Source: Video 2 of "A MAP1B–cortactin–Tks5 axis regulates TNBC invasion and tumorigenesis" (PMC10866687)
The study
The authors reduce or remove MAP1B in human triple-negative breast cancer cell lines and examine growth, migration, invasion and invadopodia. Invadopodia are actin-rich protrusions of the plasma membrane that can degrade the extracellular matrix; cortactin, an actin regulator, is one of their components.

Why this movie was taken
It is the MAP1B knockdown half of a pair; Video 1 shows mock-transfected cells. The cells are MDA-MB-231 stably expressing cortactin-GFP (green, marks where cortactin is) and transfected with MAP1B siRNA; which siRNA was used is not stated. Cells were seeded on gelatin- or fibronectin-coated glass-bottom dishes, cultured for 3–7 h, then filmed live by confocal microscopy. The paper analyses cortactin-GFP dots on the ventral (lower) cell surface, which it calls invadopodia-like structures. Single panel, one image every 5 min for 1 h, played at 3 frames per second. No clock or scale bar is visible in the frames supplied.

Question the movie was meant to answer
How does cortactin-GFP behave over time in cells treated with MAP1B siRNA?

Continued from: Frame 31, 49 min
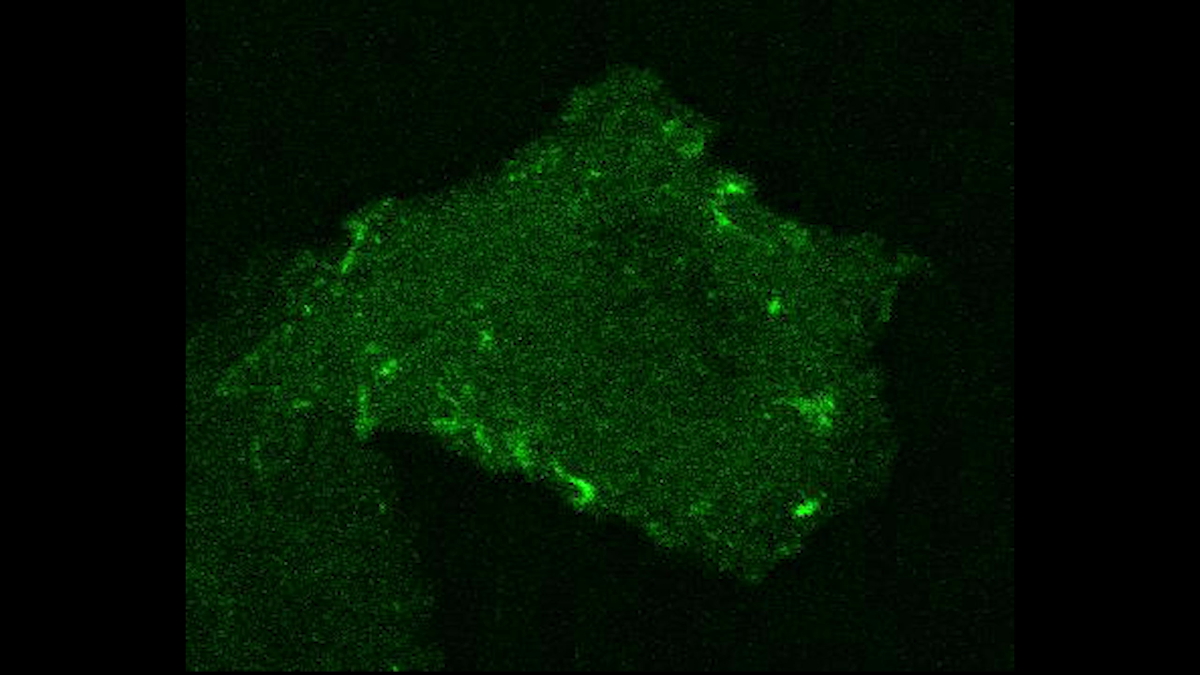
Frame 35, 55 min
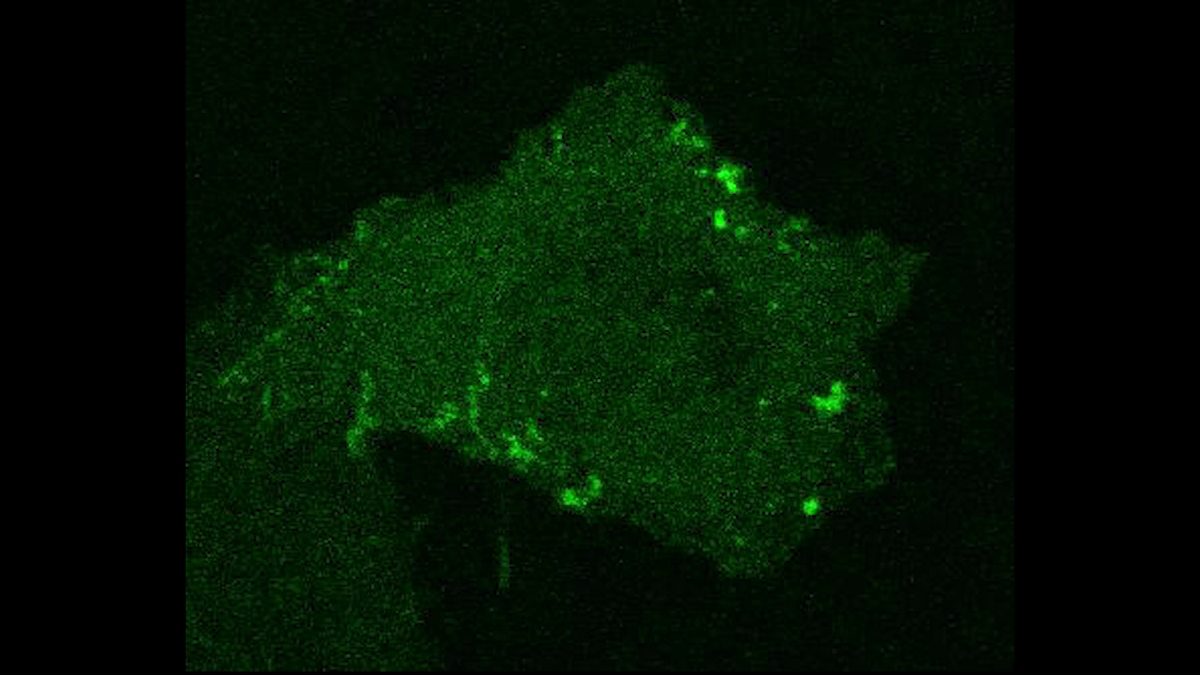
The cell has lost most of the cortactin from its best candidate for a stabilised invadopodia-like structure: the ventral dot that had been bright in four samples is now faint, but still at the same place. Its branched actin probably lost support faster than it was renewed; one dim sample cannot tell disassembly from a pause. A focus shift alone is unlikely, because nearby sites stayed bright or brightened.

The irregular patch inside the outer margin has condensed into a brighter, angular, two-lobed cluster, suggesting continued assembly or merging of several sites. The hook-shaped pair near the protrusion also persists, now as a denser edge cluster and a separate compact spot, with small dots beside them; this fits a ruffle breaking into foci, though new cores cannot be excluded.

The lobe over the neighbour still ends in a point, with cortactin foci strung along its front. The outer lower-corner site has persisted and rounded up, while the lower-margin band has split in two. A thin process below that margin now shows clearly. Fainter traces lay near the same line in several earlier frames, so it may be an existing filopodium or retraction fibre gaining cortactin or moving into focus, not a new outgrowth.

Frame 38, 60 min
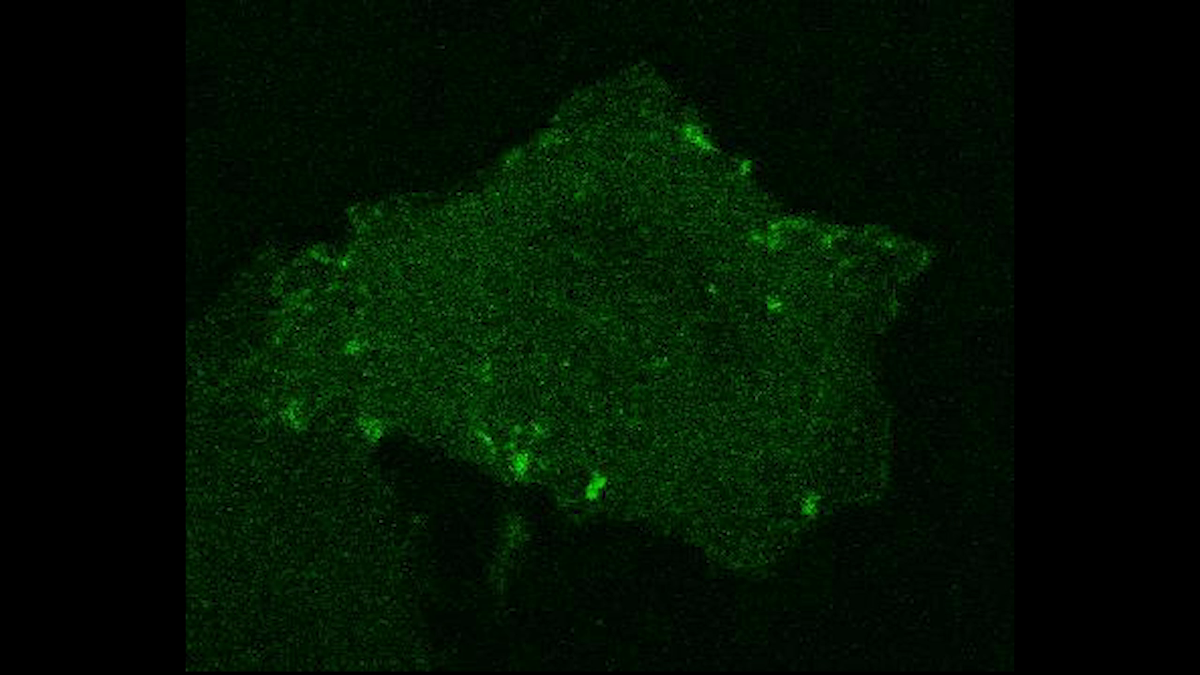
The cell ends the hour still rebuilding its cortactin sites, and the largest recent ones did not last. The two-lobed cluster inside the outer margin has disassembled, as has most of the hook-shaped pair, leaving only a small spot at the edge, so neither had stabilised as an invadopodial core.

The ventral dot that was faint in the last frame has brightened again in place, and its weaker neighbour over the dim central area persists. Cortactin is probably being recruited repeatedly to one site, perhaps an invadopodia-like structure or an endocytic or adhesion hotspot; it is the longest-followed ventral site in the film.

Cortactin also lines the margin toward the thin outer process as an arc and scattered foci, probably a new branched-actin edge network or ruffle. On the protrusion's flank, the patches have consolidated into one compact site. The lobe over the neighbour has lost its sharp, cortactin-lined point, leaving scattered foci, so that front has probably stopped advancing or withdrawn.

One half of the split lower-margin band remains bright, and the outer lower-corner site has dimmed. The process below that margin is broader and now bright closer to the cell, so it may be a fibre or a small membrane sheet.

Over the hour the cell spread by about a fifth away from the contact, and its edge sites generally outlasted its ventral ones, with this one dot as the exception.

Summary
The cell repeatedly assembles and dismantles small sites where cortactin gathers, probably on branched actin, against a large diffuse cytoplasmic pool. Cortactin is known to stabilise such networks in ruffles, endocytic patches and invadopodia, so location and lifetime matter more than brightness alone. From 0 to 16 min, the clearest sites lay at the edge and in the narrow protrusion, while most ventral dots disappeared between samples. A ventral burst at 23 min had largely gone by 28 min, and two compact dots at 28 min were lost by 32 min. A cluster at the protrusion's base at 32 min had been replaced or carried inward by 39 min and had shrunk to small dots by 44 min. One ventral dot, already visible at 16 min, was clear from 32 to 49 min, faint at 55 min and bright again at 60 min in the same place. Meanwhile the cell spread by about a fifth away from the contact and pushed a lobe across its neighbour, most pointed at 49 to 55 min, and late cortactin gathered along several edges. Diffuse signal fell by about a quarter in both this cell and its neighbour, so bleaching probably explains the overall dimming.

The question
After MAP1B siRNA, cortactin-GFP still forms dots in this cell, but few are bright beneath the body and most do not last between 5-min samples. Well inside the edge, 0 to 5 dots per sample exceed 2.5 times the local signal, and 8 of 23 are found again in the next sample. The same measurement on the mock-transfected cell of Video 1 finds 19 to 36 dots per sample, with 245 of 311 found again (about 16% expected by chance, against 1% here), and several present in all twelve images. The pair therefore fits fewer, less persistent dots after MAP1B knockdown. It is one cell per condition, with cortactin-GFP level and display settings unknown, and some mock dots lie in membrane folds or could be endosomal; no matrix readout identifies true invadopodia. Many cells, the second siRNA and rescue would be needed to assign the difference to MAP1B. Edge sites were less fleeting here: the corner toward the neighbour kept cortactin through most of the hour, and a lower-margin site from 39 to 60 min.

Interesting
First, one ventral site recurs or persists. After correcting drift, a dot lies at nearly the same place at 16 min and from 28 to 60 min, with a weak one at 23 min and perhaps at 0 min, spanning about 40 min by the 5-min interval. This could be one invadopodia-like structure with fluctuating cortactin or a lasting adhesion or endocytic hotspot. I am confident of the position, not of continuity. Faster TIRF imaging with Tks5, clathrin and paxillin markers could separate these.

Second, the cell's lobe advanced over the neighbour from about 28 min, by roughly an eighth of the cell's width by 49 to 55 min, with cortactin along its front, and lost its sharp point by 60 min. A loop of cortactin behind it grew from 32 to 44 min, then broke into streaks. This may be contact-stimulated ruffling and spreading; the advance is clear, the cause a guess. Comparing contacting with isolated cells, with a membrane marker and z-stacks, would test it.

Third, the narrow, knob-like protrusion of 0 min had a broad base by 23 min and doubled in width further out by 49 min without its tip advancing. Arp2/3-driven spreading may have filled its flanks, possibly altered by changed microtubule support. Imaging microtubules and actin together, with Arp2/3 inhibition and MAP1B rescue, would test it.

